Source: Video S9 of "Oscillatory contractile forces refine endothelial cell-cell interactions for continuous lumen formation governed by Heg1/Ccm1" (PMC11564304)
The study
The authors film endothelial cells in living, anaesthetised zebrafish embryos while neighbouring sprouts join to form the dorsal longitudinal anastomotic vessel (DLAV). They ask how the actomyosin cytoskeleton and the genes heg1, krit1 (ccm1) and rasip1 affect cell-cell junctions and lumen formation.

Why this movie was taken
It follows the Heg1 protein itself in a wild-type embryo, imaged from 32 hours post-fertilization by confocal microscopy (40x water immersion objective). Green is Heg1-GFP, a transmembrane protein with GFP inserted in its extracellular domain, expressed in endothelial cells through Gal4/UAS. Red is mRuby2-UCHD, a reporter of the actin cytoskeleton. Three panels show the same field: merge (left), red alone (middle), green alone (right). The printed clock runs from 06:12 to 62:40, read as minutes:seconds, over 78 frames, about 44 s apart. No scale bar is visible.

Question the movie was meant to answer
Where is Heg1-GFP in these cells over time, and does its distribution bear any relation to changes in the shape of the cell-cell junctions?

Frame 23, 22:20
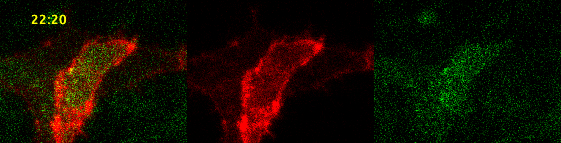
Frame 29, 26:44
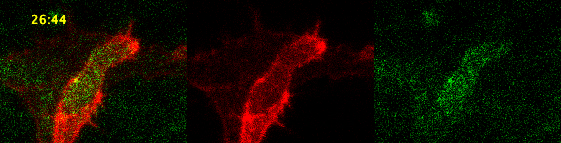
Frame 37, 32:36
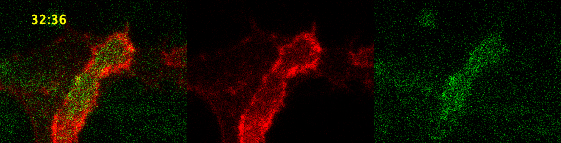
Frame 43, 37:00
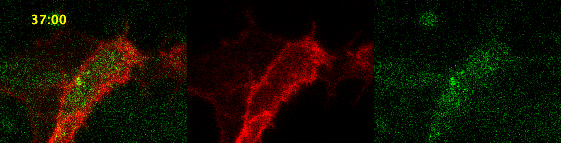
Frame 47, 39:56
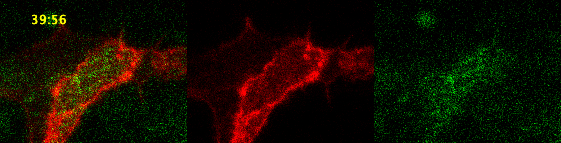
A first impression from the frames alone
One lasting Heg1-GFP cluster marks a site that bends repeatedly, and it outlasts the actin pulses there. Seen in frames: diffuse Heg1-GFP leaves the F-actin margin mostly unlined, but one brighter cluster stays at this flank from about 22:20 to the end. It overlaps dense F-actin at 37:44-38:28 and 50:56, remains after each focus disperses, peaks at 54:36-56:04 without an equally strong actin focus, and persists at 62:40 when the flank is only gently bent. It is sometimes compact and sometimes drawn out along the contour (45:04, 49:28, 57:32). Established knowledge: the Heg1 tail binds Krit1 and, separately, Rasip1, and Rasip1 restrains ROCK at junctions in cultured endothelium. Inference: the cluster could be an anchored apical or junctional pool that marks a preferred site of remodelling, perhaps limiting or ending local contractile pulses, rather than a pool recruited by the bend. A tethered endosome group is the main rival. An extracellular overexpressed GFP fusion could also cluster artificially.

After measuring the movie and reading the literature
One travelling Heg1 spot behind apparent recruitment
In the one cell filmed to show the vessel protein Heg1 gathering at cell borders when they constrict, the brightest local Heg1 signal is a single long-lived spot that is already present at the start, drifts to the border before it constricts and stays there, which may explain much of the apparent recruitment.

Heg1 is a transmembrane protein thought to help endothelial junctions contract. The first reader saw a lasting Heg1-GFP cluster at one flank from 22:20 and proposed that it marks a place that bends again and again. Everything below concerns one cell in one movie; no other movie shows Heg1-GFP, and there is no marker to say what the cluster is.

The cluster is real. It is the brightest local peak in 54 of 56 frames from frame 23 on, and its path scores about twice that of shuffled movies. It does not start at the flank. The best path begins in the interior at 06:12, moves about 7.4 um in 13 minutes, then stays almost still for 20 minutes. With that route blocked, a path from a second spot scores 184 instead of 212, so the journey is favoured rather than proved.

The spot stays 2.7-3.5 times brighter than nearby Heg1, no more so in indented frames (3.22, n = 10) than in others (3.05, n = 46). Absolute brightness does rise, together with its surroundings. An actin focus accompanies the spot once it is at the margin. The bending claim fails: indentation does not peak at the spot, and the main bend sweeps past it. Spot, actin and bending show no lagged correlation, with low power.

This bears on the source paper, which says Heg1 is recruited when constriction begins and kept until the region expands. Its 40:40 panel, between marked constrictions, still shows the spot without an arrowhead. Two lines parallel to the paper's first line give bright traces at about frames 25-50 and 55-78, resembling its two kymographs; both are this spot. Cutting it out leaves a small flank rise on one line (0.66 vs 0.58) and none on the other (0.58 vs 0.75). But my registration of the drawn lines does not reproduce the second panel, the late shift may include drift, and the spot matches only 3 of 6 arrowheads. It is therefore a likely main source of those traces, not a full replacement for the paper's reading.

The nearest known result is Rasip1 clusters moving between apical area and junction (PMC11550478). A trapped membrane patch would fit that; a vesicle group fits equally well, and S13 has a long-lived two-channel spot. Tracking spots in 3D in more Heg1-GFP embryos, with contour-following kymographs and an endosome marker, would decide it.

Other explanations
1. Endosome/vesicle group held under the cortex. For: compact, seen in the interior, lasts 56 min, second spot B nearby, similar spot in S13. Against: local actin focus at the margin; 0.56 um/min is slow for motor-driven transport (established knowledge). ~45%.
2. Apical membrane patch carried by cortical flow and trapped at the junction, like Rasip1 clusters (PMC11550478). For: slow directed motion, actin focus after arrival. Against: no apical or junction marker here. ~40%.
3. Overexpression aggregate or autofluorescent body. For: UAS line, S13 spot in both channels. Against autofluorescence: little red excess in frames 1-13. An aggregate is not excluded. ~15%.
Cutting across 1-3, and about what happens at the flank:
4. New recruitment at each constriction (the paper's reading). For: absolute brightness rises; 2 of 6 arrowheads unexplained; residual 0.66 vs 0.58 at +5 px. Against: spot predates constriction; ratio constant. ~20% as main cause in this cell.
5. The flank spot forms from B or de novo rather than from the interior spot. For: score 184 without the interior route. Against: 212 with it; B remains separate. ~20%.
6. Projection or folding at a bend. Against: spot seen in unbent states; indentation does not peak there. <5%.
7. Anchored pool that marks repeated bending (first reader). Holding fits frames 20-49; site-marking fails the shifted-contour control. ~10%.

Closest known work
Nearest: PMC11550478 (opened): Rasip1, Heg1's partner, forms clusters in the apical area and translocates to constricting junctions and back (15 samples for that figure). Same route and setting; differs in protein, is read as shuttling, and I found no single cluster followed as a lasting object. PMC11564304 (source, opened): same spot, read as intermittent recruitment. PMC4733052 (opened): HEG1 brings Rasip1 to junctions; Rasip1 lacking the HEG1-binding region stays on vesicles near junctions; cultured cells. PMC8380458, PMC6692109: abstracts only. Left as new: in one cell, the Heg1 enrichment is mostly one persistent spot that predates the constriction.

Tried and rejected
Mask-based concavity and actin ranks: mask leaks into the neighbour, rank biased; replaced by the shifted-contour test. Lagged cross-correlation: nothing significant, low power. Kymographs along the lines as drawn: line 1 roughly, line 2 not like print. Spot B after frame 46: track jumps, not used. Drift: the out-of-cell blob hardly moves in frames 1-40 (x 56 to 54), then shifts about 12 px left with dimming near frames 50-54, suggesting drift and a focus change, so late displacements, and the +12 px window in particular, may partly reflect drift. Claim that one spot is nearly all local Heg1 signal: narrowed after counting arrowheads (3 of 6).

